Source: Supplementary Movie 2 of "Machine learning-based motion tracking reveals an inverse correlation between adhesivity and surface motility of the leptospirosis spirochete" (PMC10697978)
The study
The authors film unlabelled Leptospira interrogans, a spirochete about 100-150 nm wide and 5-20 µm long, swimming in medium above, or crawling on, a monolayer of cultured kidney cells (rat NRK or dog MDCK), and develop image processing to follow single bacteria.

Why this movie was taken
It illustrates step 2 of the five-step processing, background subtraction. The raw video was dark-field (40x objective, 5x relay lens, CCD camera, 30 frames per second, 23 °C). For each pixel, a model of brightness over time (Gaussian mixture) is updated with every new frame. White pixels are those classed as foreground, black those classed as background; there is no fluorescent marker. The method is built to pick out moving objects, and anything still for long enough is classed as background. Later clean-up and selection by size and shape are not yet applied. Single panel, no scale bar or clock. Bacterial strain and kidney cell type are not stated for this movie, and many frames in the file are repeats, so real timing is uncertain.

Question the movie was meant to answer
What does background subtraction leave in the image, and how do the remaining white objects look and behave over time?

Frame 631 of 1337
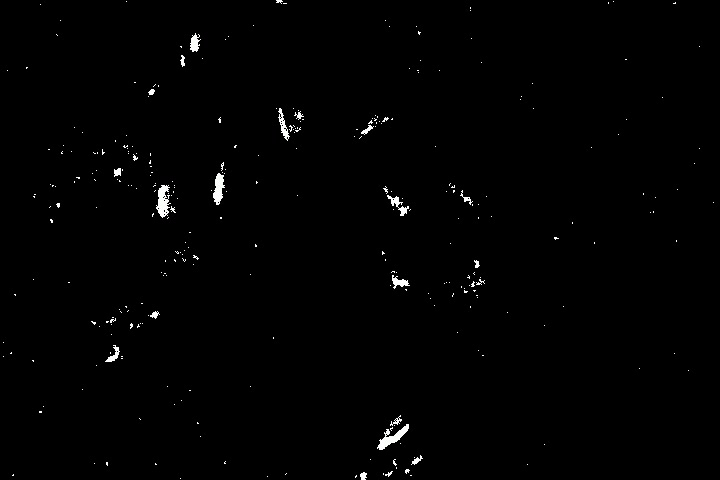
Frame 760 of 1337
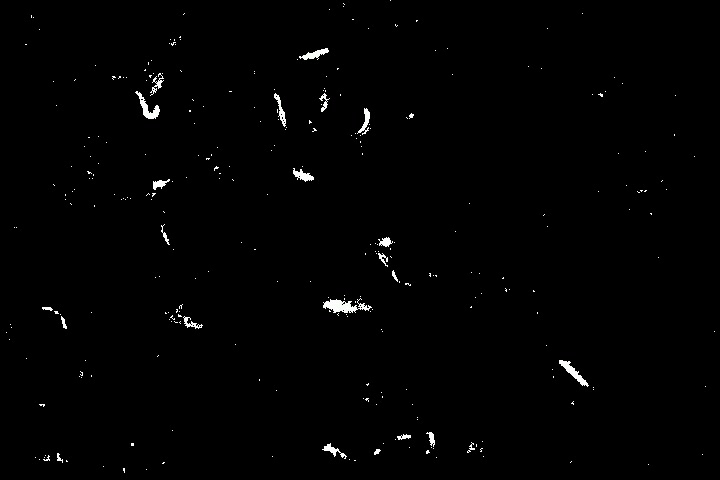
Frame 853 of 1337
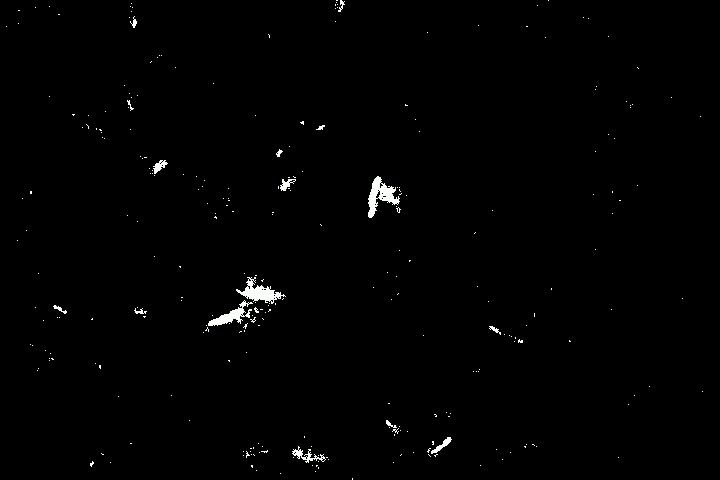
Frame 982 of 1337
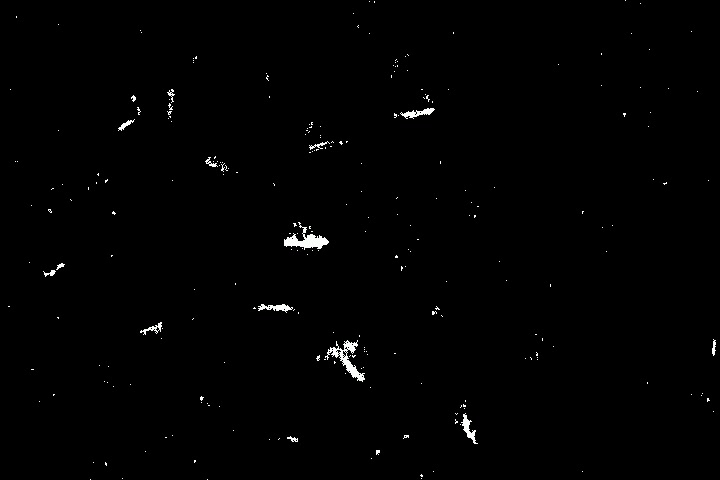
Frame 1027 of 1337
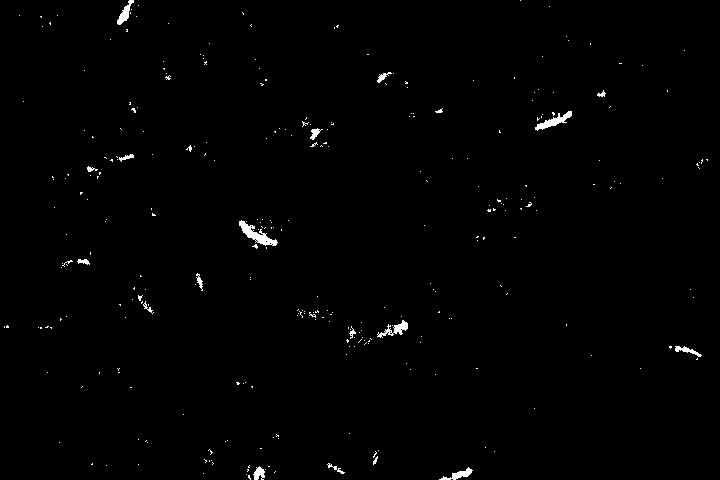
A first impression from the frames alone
The sharp bend seems to switch from one end of a nearly stationary body to the other. Seen: the cell forms a U open toward the top at 733 and a lower hook at 760. By 763 the bend is at the upper part, and by 792 the cell is an inverted U, with little net travel. Earlier comparison with the unprocessed recording showed a thin, sharp body, which supports real bending. Inference: a bend could travel along the body, the two flagellated ends could alternate between hooked and straight states, or a rigidly bent cell could roll about a partial attachment. The short separation of 760 and 763 suggests a fast change, but repeated frames prevent a reliable duration. The mask could also show old and new positions together.

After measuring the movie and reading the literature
A bacterium slides along its own curved path
A spiral bacterium that seems to bend first one end and then the other is, in this one filmed event, crawling lengthwise like a train on a curved track, so a bend that stays put in the image passes from its front to its rear.

What could not be tested comes first. All the paper's movies come from one recording, so there is no independent repeat. Time per frame is unknown, depth and rotation are invisible, and no sideways-moving cell served as a control. The main claim concerns one bend of one cell.

A leptospire on a kidney-cell layer looks, in the mask, like a U, then a lower hook, then an inverted U. The first reader took this as a bend switching ends on a nearly stationary body. The shapes are real: the unprocessed recording shows one thin body in each frame. The body is not stationary. Between 727 and 793 its front and rear each advance about 55 pixels along a folded path, about 1.35 body lengths.

The lower bend keeps its place in the image from 727 to 760 while its position on the body goes from near the front to near the rear. The upper bend is a different one, of opposite curvature. The strongest test uses only older outlines: the rear half of the body lies on them in 20 of 20 frames, while the front often leaves them. Sliding beats rigid motion in 15 of 15 moving steps, though the slide score uses only the overlapping part. Some steps fit badly, chiefly 721-724 and 724-727, and 760-763 is one large jump with 62% overlap. Small sideways displacement alone would not exclude a turn of a few degrees.

The cell backs up twice and once re-advances on another line. Later it follows a second kink, and one other cell, picked for its curve, behaves likewise. The faint upper-right streak is a vacated position.

A rolling bent cell or alternating hooked ends fit poorly, although two stills alone (733 and a mirrored 760) could suggest rolling.

This is what known crawling predicts: lengthwise motion described as slip-less, with reversals on kidney cells. The source paper's Fig. S6a already shows a winding footprint of a crawling labelled leptospire, and a reviewer noted a constrained path, possibly under or inside host cells. What remains is the frame-by-frame view of a bend crossing the body. Seen: path following in this event. Untested: what drives it, what holds the path, and how common it is.

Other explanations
Alternating hooked ends on a stationary body: about 4%. For: Leptospira ends switch hook/spiral (PMC8837006). Against: both ends travel about 55 px and the bend crosses mid-body.
Active bending wave on a body that stays put: about 2%. Against: same evidence.
Rigidly bent cell rolling about an attachment: about 1%. For: with a mirror flip 733 matches 760 to 1.94 px. Against: even with a flip 733 to 763 leaves 4.38 px, and steps 727-730, 739-742, 745-748 about 5 px; a simulated half roll displaces the outline by a median 9.25 px.
Old and new positions together, or two cells: about 1% for the main body (one line per raw frame); shown for the faint upper-right streak only.

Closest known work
Nearest: PMC10697978 (source, opened), Fig. S6a: winding footprint of a crawling leptospire. Same: lengthwise crawling on a curved trail. Left over: frame-by-frame demonstration that the bend stays put and crosses the body.
PMC8837006 (opened by passages): crawling is PF-dependent, by cell-cylinder rotation, mediated by mobile adhesive components, 'utterly slip-less'; a 1975 paper showed a trail. Left over: the hairpin.
PMC7419657 (opened by passages): persistent and frequently reversing crawling on kidney cells; centroid tracks in the passages read.
PMC12956854 (opened by passages): gliding cyanobacterial filaments backtrack slime traces after reversal and sometimes leave them. Other organism and drive.
PMC9310662 (abstract only): leptospires enter and exit macrophages.

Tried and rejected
Negative control: the two regions chosen as sideways-sweeping cells contained other crawling or crossing cells, so no real negative control exists. Simulated ones: a 5-degree turn gives median 0.26, p90 0.86 px; 10 degrees 0.39, 1.69; 20 degrees 0.73, 3.16; a 2.8 px shift 1.33, 2.7; half roll 9.25, 14.8. The observed median (0.26) alone therefore cannot exclude a turn of about 5 degrees; the p90 (0.58) and the older-outline test are what count. 
The common-track fit is partly circular; replaced by the older-outline test. 
760 on 727 gave 6.3 px; uninformative, as the arms of the U lie side by side. A track cut at 766 gave misfit after 784, removed by extending it to 793. 
Reviewer's circled cell: only 3 usable steps of a short fragment. 
No speed or duration claimed: real time per file frame is unknown.

